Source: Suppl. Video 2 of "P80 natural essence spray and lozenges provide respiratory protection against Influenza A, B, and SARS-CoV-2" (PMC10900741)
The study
The authors grow primary normal human bronchial epithelial cells at an air-liquid interface into differentiated airway epithelium with cilia and mucus, and test P80, a longan plant extract, as a spray or lozenge applied before infection with SARS-CoV-2 or influenza viruses.

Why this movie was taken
It belongs to the preliminary tests of the spray on tissue, without virus. This culture is the control, sprayed with D-PBS. Fluorescently labelled beads were added so that their movement could be used to assess mucociliary clearance. Live imaging was on an Operetta CLS, with bead tracking in Harmony software. One greyscale panel is overlaid with coloured outlines and arrowed tracks; the paper does not define the individual colours, nor say which channel is the greyscale. No clock or scale bar is given; the file has 61 frames.

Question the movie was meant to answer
How do beads on the surface of a control airway culture move, in which directions and how far?

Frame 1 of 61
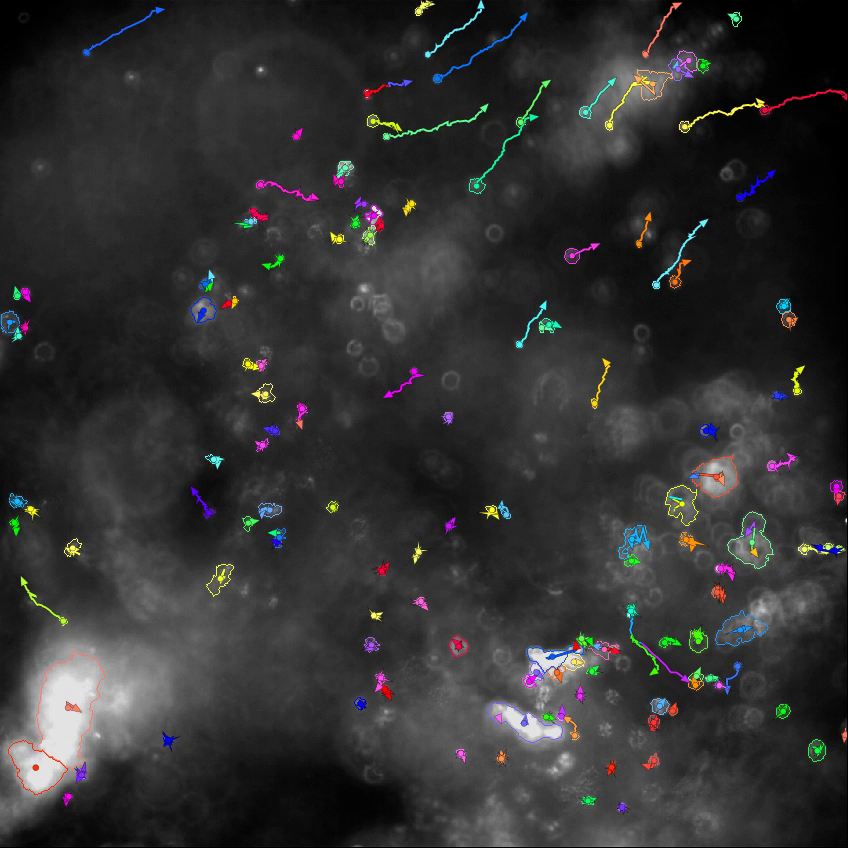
This culture is a human bronchial epithelium differentiated at an air-liquid interface. In such tissue, ciliated cells beat in a thin periciliary fluid while secretory cells supply the mucus above it. When neighbouring cilia share a beat direction, their strokes push the mucus and anything caught in it along one path. The beads are passive cargo, so they report that transport rather than the cilia themselves, and this D-PBS-sprayed control gives the baseline against which P80 can be judged.

Transport looks patchy. In one sector, beads have long, nearly straight tracks sharing a similar heading. The companion brightfield and nuclear-stain recording of this field shows that sector as a smooth stretch with few nuclei in focus, so its drive may come from cilia below the focal plane or some distance away. Most short, tangled tracks sit over textured, cell-rich tissue, where beads may be held by mucus or cells, or lie above sparse or poorly coordinated cilia. A few tracks head in other directions, including a small group near the bright clumps, hinting at separate local currents. Because whole tracks are already drawn in this first frame, they probably summarise each bead's full tracked path rather than past movement.

The bright masses are dense bead aggregates, since the companion recording shows them strongly bead-labelled. The faint rings are beads out of focus, suggesting a surface layer with some depth; defocus makes them look two to three times wider than the beads.

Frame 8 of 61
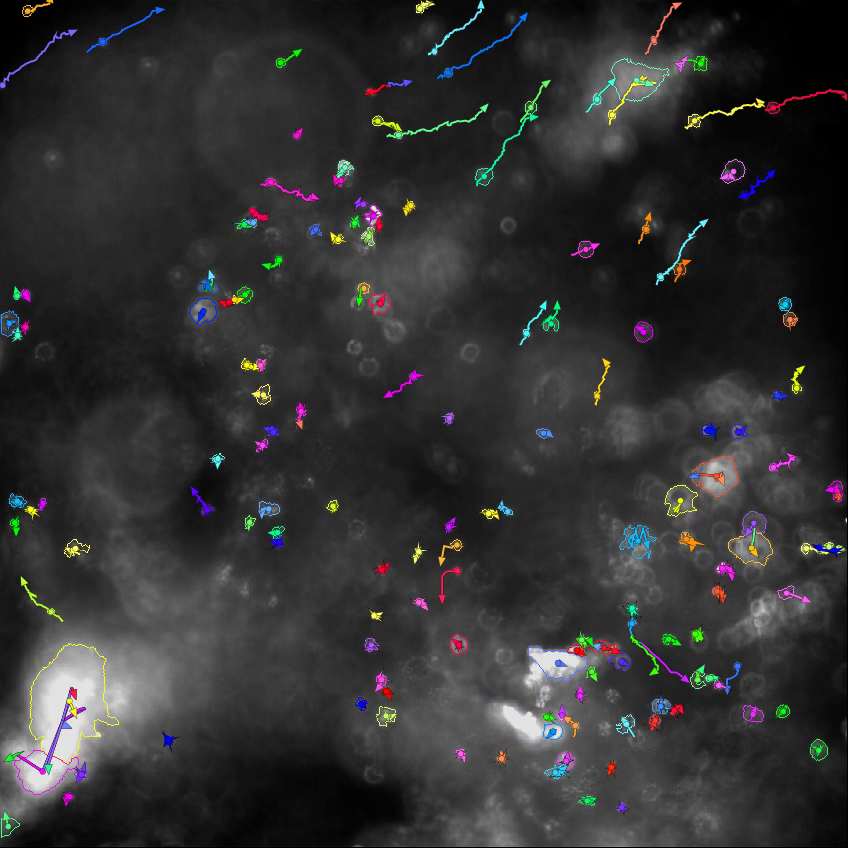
The surface layer in the sector opposite the largest mass keeps moving one way, presumably driven by cilia that are not in view. Beads there creep along their tracks by about two bead diameters, each covering only part of its path, so the drive looks sustained rather than a brief push. This supports reading the lines as whole trajectories; tracks also appear complete when new beads are picked up, including one at the field edge. Some unoutlined, out-of-focus beads drift the same way, so the current probably carries beads at more than one depth.

Transport stops over short distances: other rings nearby barely move, and beads in the knotted tracks only jitter in place. They are probably held by mucus or lie over poorly coordinated cilia. One bead beside the largest mass moves against the main heading, suggesting a local eddy or differently oriented cilia.

The largest mass and the small clumps stay put. Their long, straight internal tracks probably come from outlines being redrawn, not from transport. A bead knot at the edge of the upper hazy mass is different: it creeps about one bead diameter against the stream, so even aggregated beads are not all anchored. The small current suggested near the other clumps remains unproven.

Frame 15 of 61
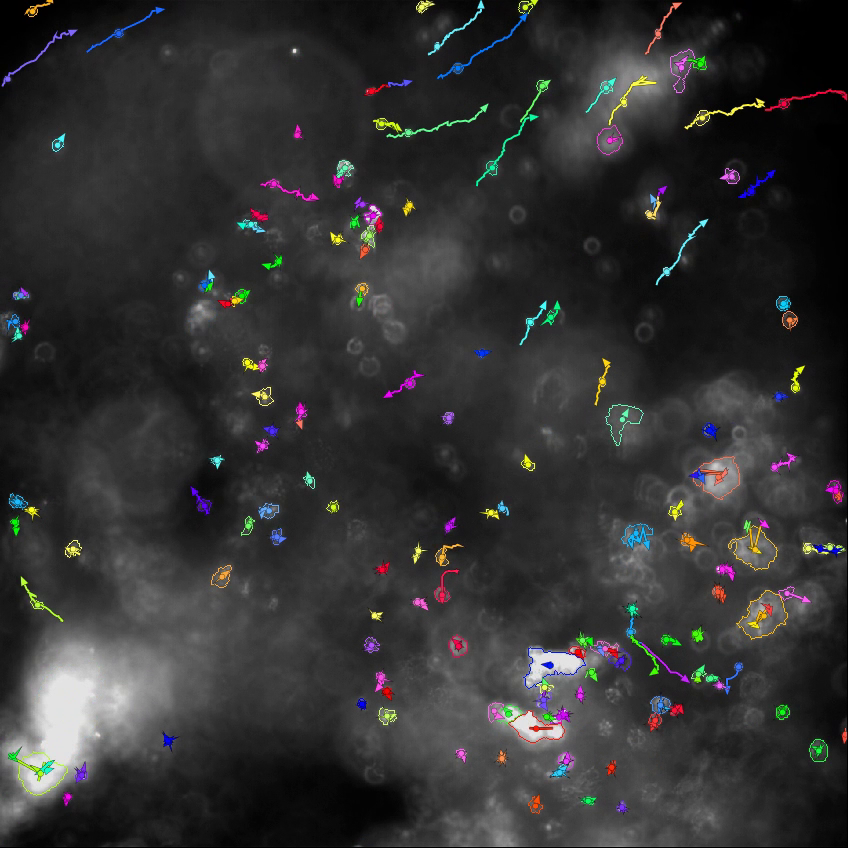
Transport continues in the same sector without a visible pause. Most beads there have advanced by about one and a half bead diameters along similar headings, as expected if many unseen cilia push the layer the same way. A few have gone well over two diameters, so speed varies locally, perhaps with mucus thickness or bead depth. An unoutlined, out-of-focus bead drifts with them, which strengthens the case that the current has some depth.

Elsewhere, two neighbouring beads near the middle of the field shift sideways and then turn away from the main stream, together, speeding up as they turn and blurring as they change height, while nearby beads only jitter. Their shared turn out of the focal plane suggests a small eddy rather than a flat stream. The bead beside the largest mass keeps its own heading too.

The long tracks inside that mass have vanished while it stays put, supporting outline redrawing. Tracks also end on beads that remain visible, and one bead's path appears split between tracks, so track length can understate how far a bead is carried.

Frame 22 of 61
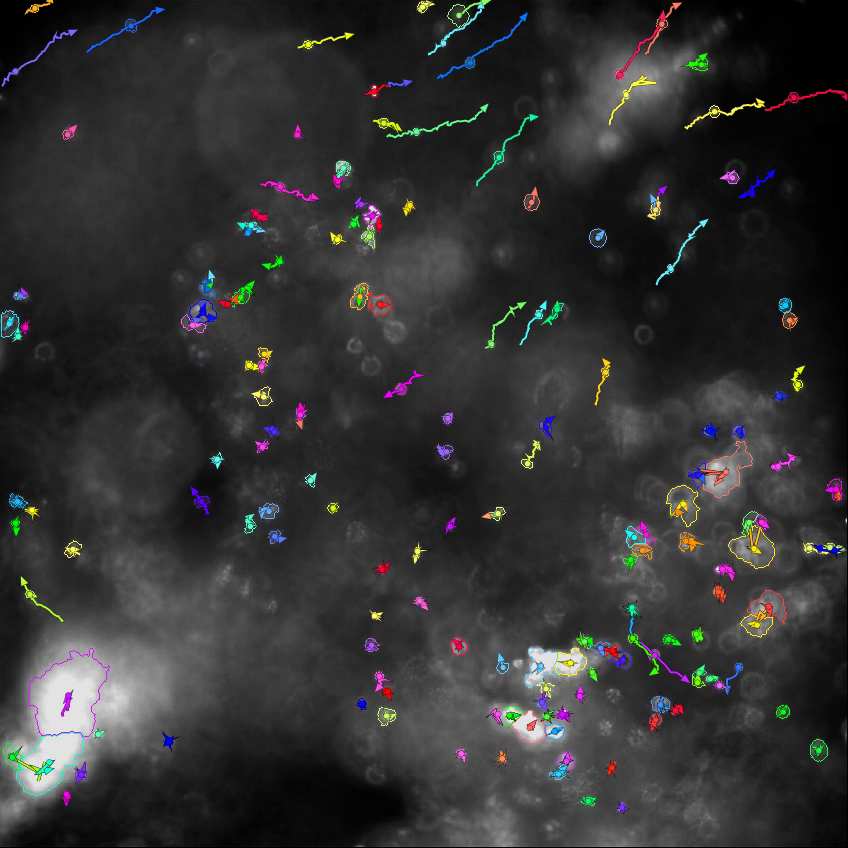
The surface layer along the whole upper margin keeps moving at about the same rate. Beads there again advance by about one and a half bead diameters on similar headings, including some at the far left, so the coordinated flow is broader than one corner. Two rings that had drifted without outlines, plus one at the left, are now tracked moving the same way.

Movement fades toward the middle: a bead at the stream's inner edge gains a track with the same heading but has barely advanced. Ciliary drive or mucus mobility probably declines there. Some beads within the stream stay fixed beside moving ones, so they may be stuck to cells or trapped in mucus.

The fastest transport is now an eddy left of the small clumps. As their tracks end, the central pair is swept down toward those clumps, five to seven bead diameters between two consecutive frames, switching between rings and sharp spots as they change height. Other headings persist: a central bead moves roughly against the stream, the bead beside the largest mass keeps creeping its own way, and beyond the clumps a bead starts to move away from them. Local swirling has been seen in other bronchial cultures (PMC7242329), so separate ciliary drives are plausible here.

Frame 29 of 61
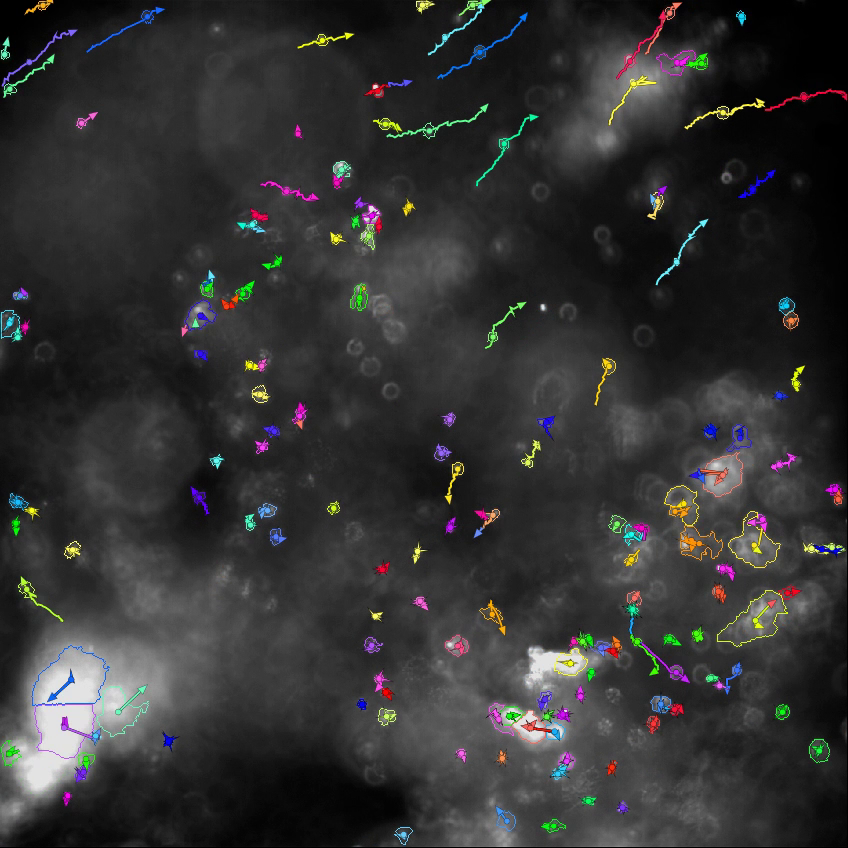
The surface layer along the upper margin keeps moving without a pause, but its speed is graded in this interval. Beads there, and toward the left edge, advance by about two bead diameters, while those deeper in the stream cover roughly two-thirds of that on similar headings. Ciliary drive probably weakens with distance, or the mucus resists more.

Separate currents near the smaller clumps are now better supported. On their left, the swept beads turn back and move away from the clumps again, blurred at a different height, as expected of a closed, three-dimensional eddy. On the other side, one bead slides steadily away from the clumps and the main stream, more than four diameters and farther than the stream beads, while its neighbours hardly move. It may ride a small, differently oriented ciliary patch or a loose mucus strand. The central counter-moving bead comes to a halt near the end of its track, its ring widening as it leaves focus.

Several stream beads lose their outlines yet remain visible farther along, so a track's end need not mean transport stopped. The big mass stays put while its internal arrows change, again outline redrawing.

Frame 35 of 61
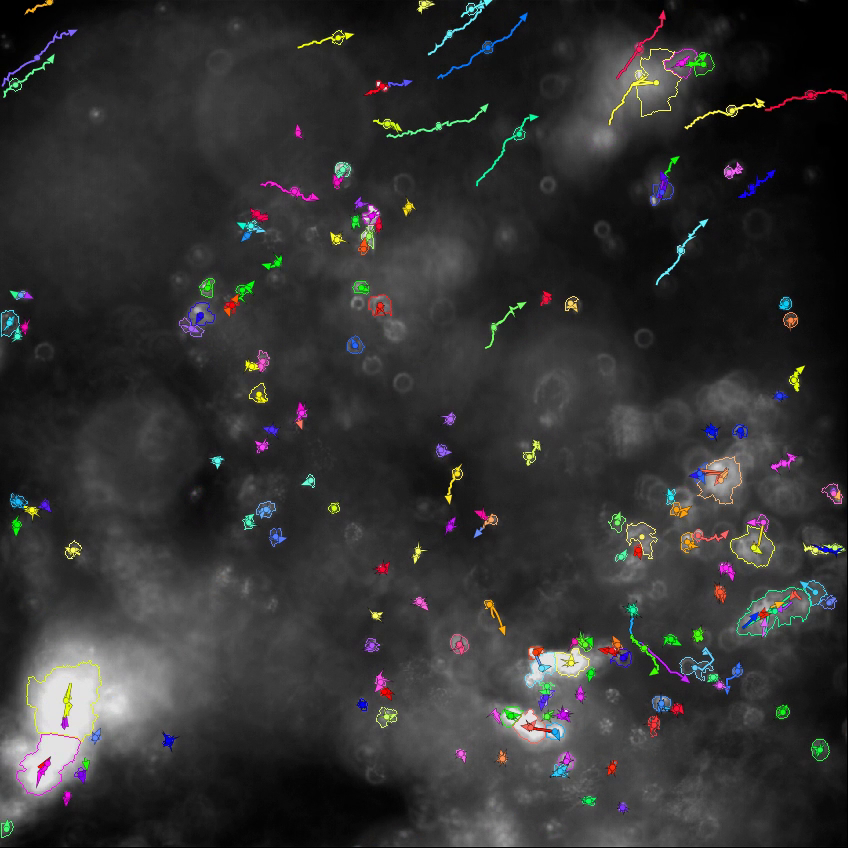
Transport persists with the same heading, but speed varies between neighbouring beads. Several stream beads, including one beside the upper hazy mass, advance by about two bead diameters, while others close by cover less than one. A deep bead is among the fastest, which weakens my suggestion that the drive falls smoothly with depth. A patchwork is more likely, perhaps set by bead height in the mucus, local mucus stiffness or ciliary beating.

Unoutlined rings drift with the stream too, and one bead gains a track after having already moved with it. A deeper stream bead loses its track but remains visible, still edging forward, so the tracks again undercount transport.

The earlier counter-moving bead, now an unoutlined wider ring, reverses and drifts back along the stream's heading, so opposite flows probably run at different heights there. A second bead, nearer the middle, creeps slowly against the stream. Tracking of the bead beside the largest mass ends. The bead that slid from the small clumps remains visible without an outline and stops beside a stationary ring, while on their left a bead hovers at the top of the eddy. The largest mass, the small clumps and the knotted beads stay put, probably held by mucus, while redrawn outlines produce new internal arrows.

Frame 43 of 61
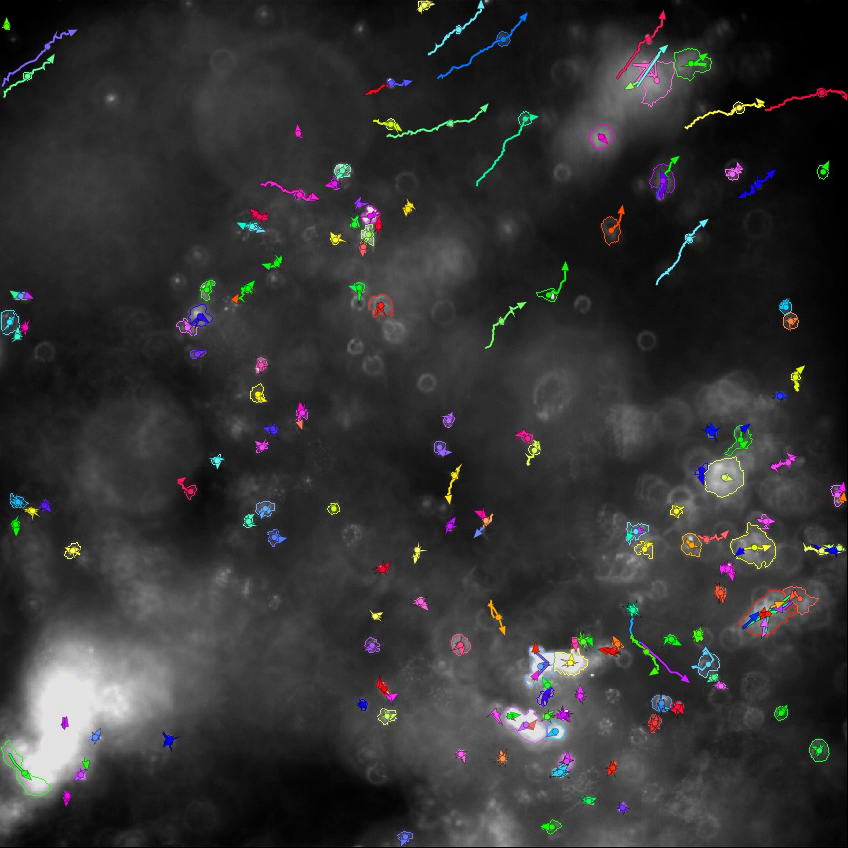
The upper stream still carries beads the same way, with no sign of running down. Most beads there and at the far left advance by about one to two and a half bead diameters on similar headings. Two of the deeper tracked beads keep pace with many beads nearer the edge, which again favours patchy drive or drag over a smooth decline with depth.

Out-of-focus rings beside them also drift, one outlined only briefly and others more sideways. Beads at different heights in the mucus may feel the flow differently. A compact, sharply focused bead in the inner stream loses its outline for a few frames and is then picked up as a new track; it stays visible throughout, so nothing new has landed.

Near the small clumps, the bead hovering at the top of the eddy turns and heads back toward them, away from the stream, speeding up as it goes. That local current therefore persists as a circulation rather than a one-way drift. The ring that had been moving against the stream continues back along the stream's heading, about four diameters, while the second counter-moving bead almost stalls. The largest mass, the clumps and the knotted beads remain in place.

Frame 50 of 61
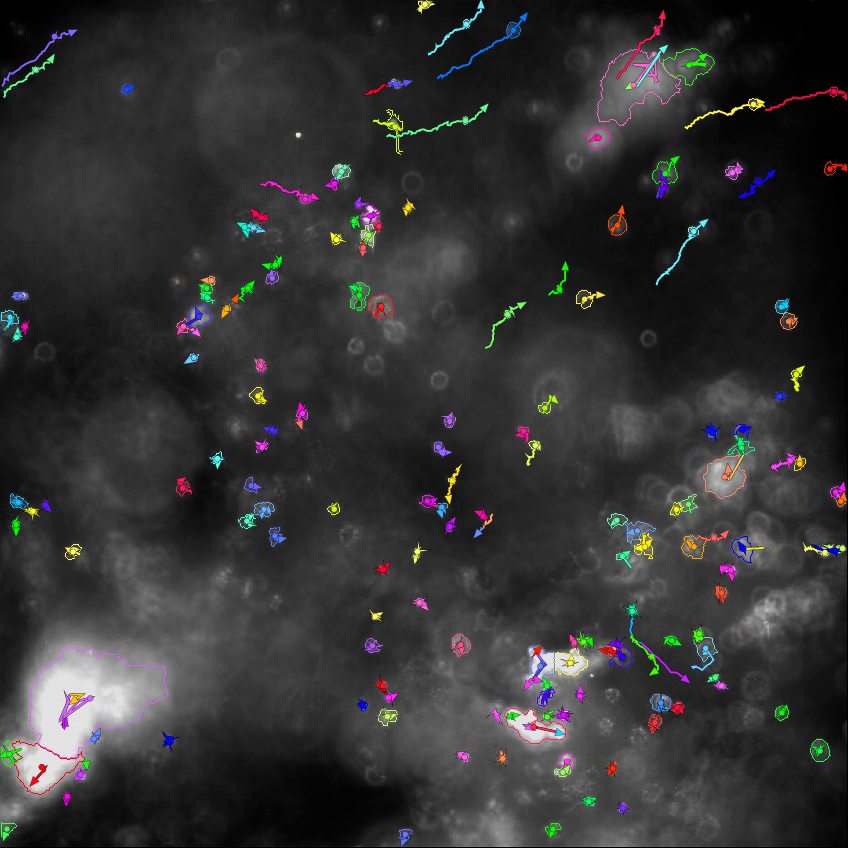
Transport is still running at a similar pace along the upper stream, with no sign that the D-PBS-sprayed epithelium is tiring. Tracked beads there and at the far left advance by roughly one to two and a half bead diameters, keeping their headings. Between these groups, a small, previously unoutlined bead drifts a similar distance the same way before it is tracked, supporting one broad field of directional flow.

Transport is still interrupted locally. A sharply focused particle between the streaming beads stays fixed, probably stuck to the epithelium or held in dense mucus. Nearer the middle, the ring that once moved against the stream drifts about two bead diameters along its heading, while neighbouring beads barely move, so some surface fluid or mucus is mobile even among the knotted tracks.

The eddy beside the small clumps completes its downstroke: the sliding bead loses its track but stays visible, speeds toward the clumps as a sharp spot, then blurs and starts back. Turning while it leaves focus suggests it circulates through depth, perhaps driven by a nearby ciliary patch. The second counter-moving bead creeps about one diameter. The largest mass and clumps remain in place while their outlines and internal arrows change; the knot on the upper mass still edges against the stream.

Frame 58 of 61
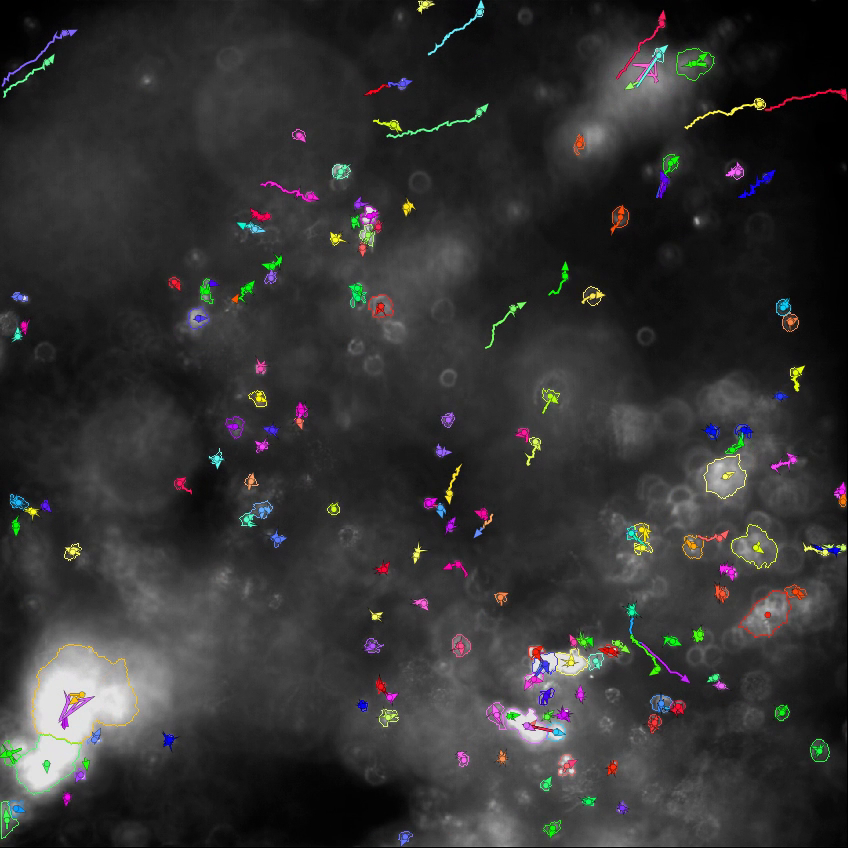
Transport in the upper stream continues to nearly the end of the recording with no obvious slowing, so this D-PBS-sprayed epithelium sustains directional movement of its surface layer. Beads near the upper margin advance by up to nearly three bead diameters, one reaching the field edge, while most farther in cover one to one and a half. Out-of-focus rings drift the same way, and two stream beads have lost their tracks yet remain visible farther along.

Moving beads now sit at or near their arrow tips, strongly supporting the reading that each line is a whole trajectory drawn in advance.

Beside the small clumps, the eddy's return stroke carries the blurred bead about seven diameters back away from them, fast at first and then slowing until it is tracked again. A second return in the same place, some 27 frames after the first, makes a lasting circulation more likely than a chance drift. The drive also reaches inward: a bead in the central haze edges along the stream's heading, though its neighbours barely move. The second counter-moving bead advances about two diameters, so its stall was temporary; local mucus drag or differently aligned cilia could explain its separate course.

The knotted beads, the sharp particle, the largest mass and the clumps remain in place, probably held by mucus or cells.

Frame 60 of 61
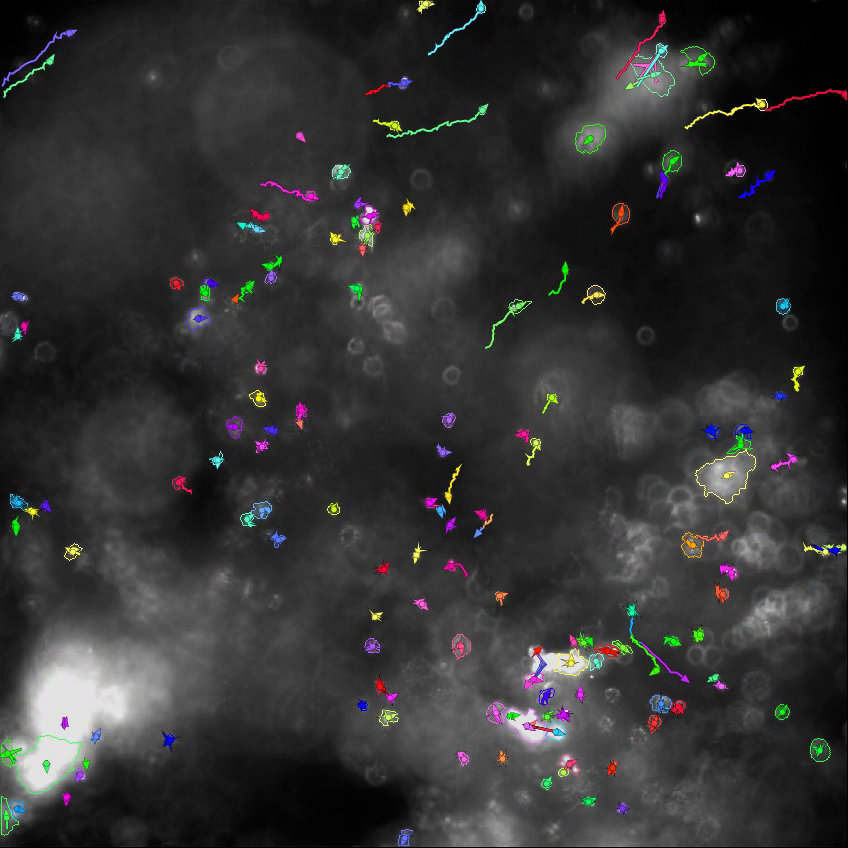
The surface layer is still moving at its earlier pace. In this much shorter interval, beads in the upper stream creep forward by about half a bead diameter on unchanged headings, about what steady transport predicts, so the small steps do not indicate slowing. An unoutlined ring near the middle also appears to edge along the stream's heading, weakly supporting some drive beyond the main current. The knotted beads, the largest mass and the clumps hold their places. Several masses and rings lose their outlines but remain visible, so nothing has been cleared there.

Over the whole recording, this control epithelium shows sustained but patchy transport: the longest stream tracks span about 18 bead diameters, roughly an eighth of the field's width, in a shared direction, while many beads only jitter. Beside the small clumps, beads instead circle through changing focus, and a knot on the upper mass has crept some five diameters against the stream. Ciliary drive above mobile mucus, with local eddies, trapping or poorer coordination elsewhere, is the likeliest explanation. Without cilia in view these causes cannot be separated, and without a clock or scale bar no absolute speed follows.

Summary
In airway epithelium, ciliated cells push surface fluid and mucus when neighbouring strokes align, and the beads ride as cargo. This D-PBS-sprayed culture shows lasting but patchy transport. Beads along the upper margin follow similar headings from frame 1 to frame 60 (frame 61 repeats it). Most advance about one and a half bead diameters between compared frames and reach their arrow tips by frames 58–60, so each line is a whole trajectory drawn in advance. The pace does not decline: beads followed throughout averaged 0.16% of field width per frame in the first half and 0.18% in the second. The field itself does not shift.

Elsewhere, many beads only jitter. The companion recording of the same field shows that they lie mostly over textured, cell-rich tissue, while the stream crosses a smooth stretch with few nuclei in focus. So they are probably held by mucus or cells, and the cilia driving the stream may lie out of focus or at a distance. The largest mass and small clumps stay in place while their outlines and arrows change, but a bead knot on the upper hazy mass creeps about five diameters against the stream. Beside the small clumps, beads circle in an eddy that moves them toward the clumps and back.

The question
The movie answers this largely in relative terms. In the upper stream, beads move toward the field's upper right, with headings fanning from nearly sideways to steeply upward; one nearby track bends slightly downward. The longest tracks span about 18 bead diameters, or 13% of the field's width; tracker outlines are wider than the beads because of blur. Beads nearer the upper margin averaged about a quarter faster than deeper ones, with wide overlap. Many others stay almost in place. Minor motions include one central bead that moves against the stream until about frame 27 and then reverses, a second that creeps against it from about frame 24, one that slides away from the small clumps (frames 18–33), and the eddy. Broken tracks understate distance, and redrawn outlines create false movement. Without a scale or clock, absolute distance and speed are unknown, and with cilia unseen, ciliary drive is inferred.

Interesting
1. Mobile and fixed beads lie side by side, as in frames 22 and 50. Mucus tethering, contact with cells or patchy ciliation could cause this. I am confident of the contrast, but not of its cause. High-speed imaging of beating, then cilia and mucin staining at the same sites, with gentle mucus washing, would test it.

2. Beads beside the small clumps sweep toward them (frames 15–22 and 41–48) and return blurred (frames 23–28 and 49–58), changing height as they turn. The motion is clear; that the same bead makes both loops is probable. Swirls whose size depends on ciliary density occur in other bronchial cultures (PMC7242329), and simulated sparse cilia give local rotation (PMC12779159), so an isolated ciliary patch is a good candidate. Fast z-stacks and maps of basal-body orientation would help.

3. Out-of-focus rings drift along with focused beads (frames 8–58), suggesting flow at several depths. Passive drift after spraying could contribute, although the steady pace argues against a current that is dying away. Stopping the cilia with a dynein inhibitor would show whether the drift needs beating.

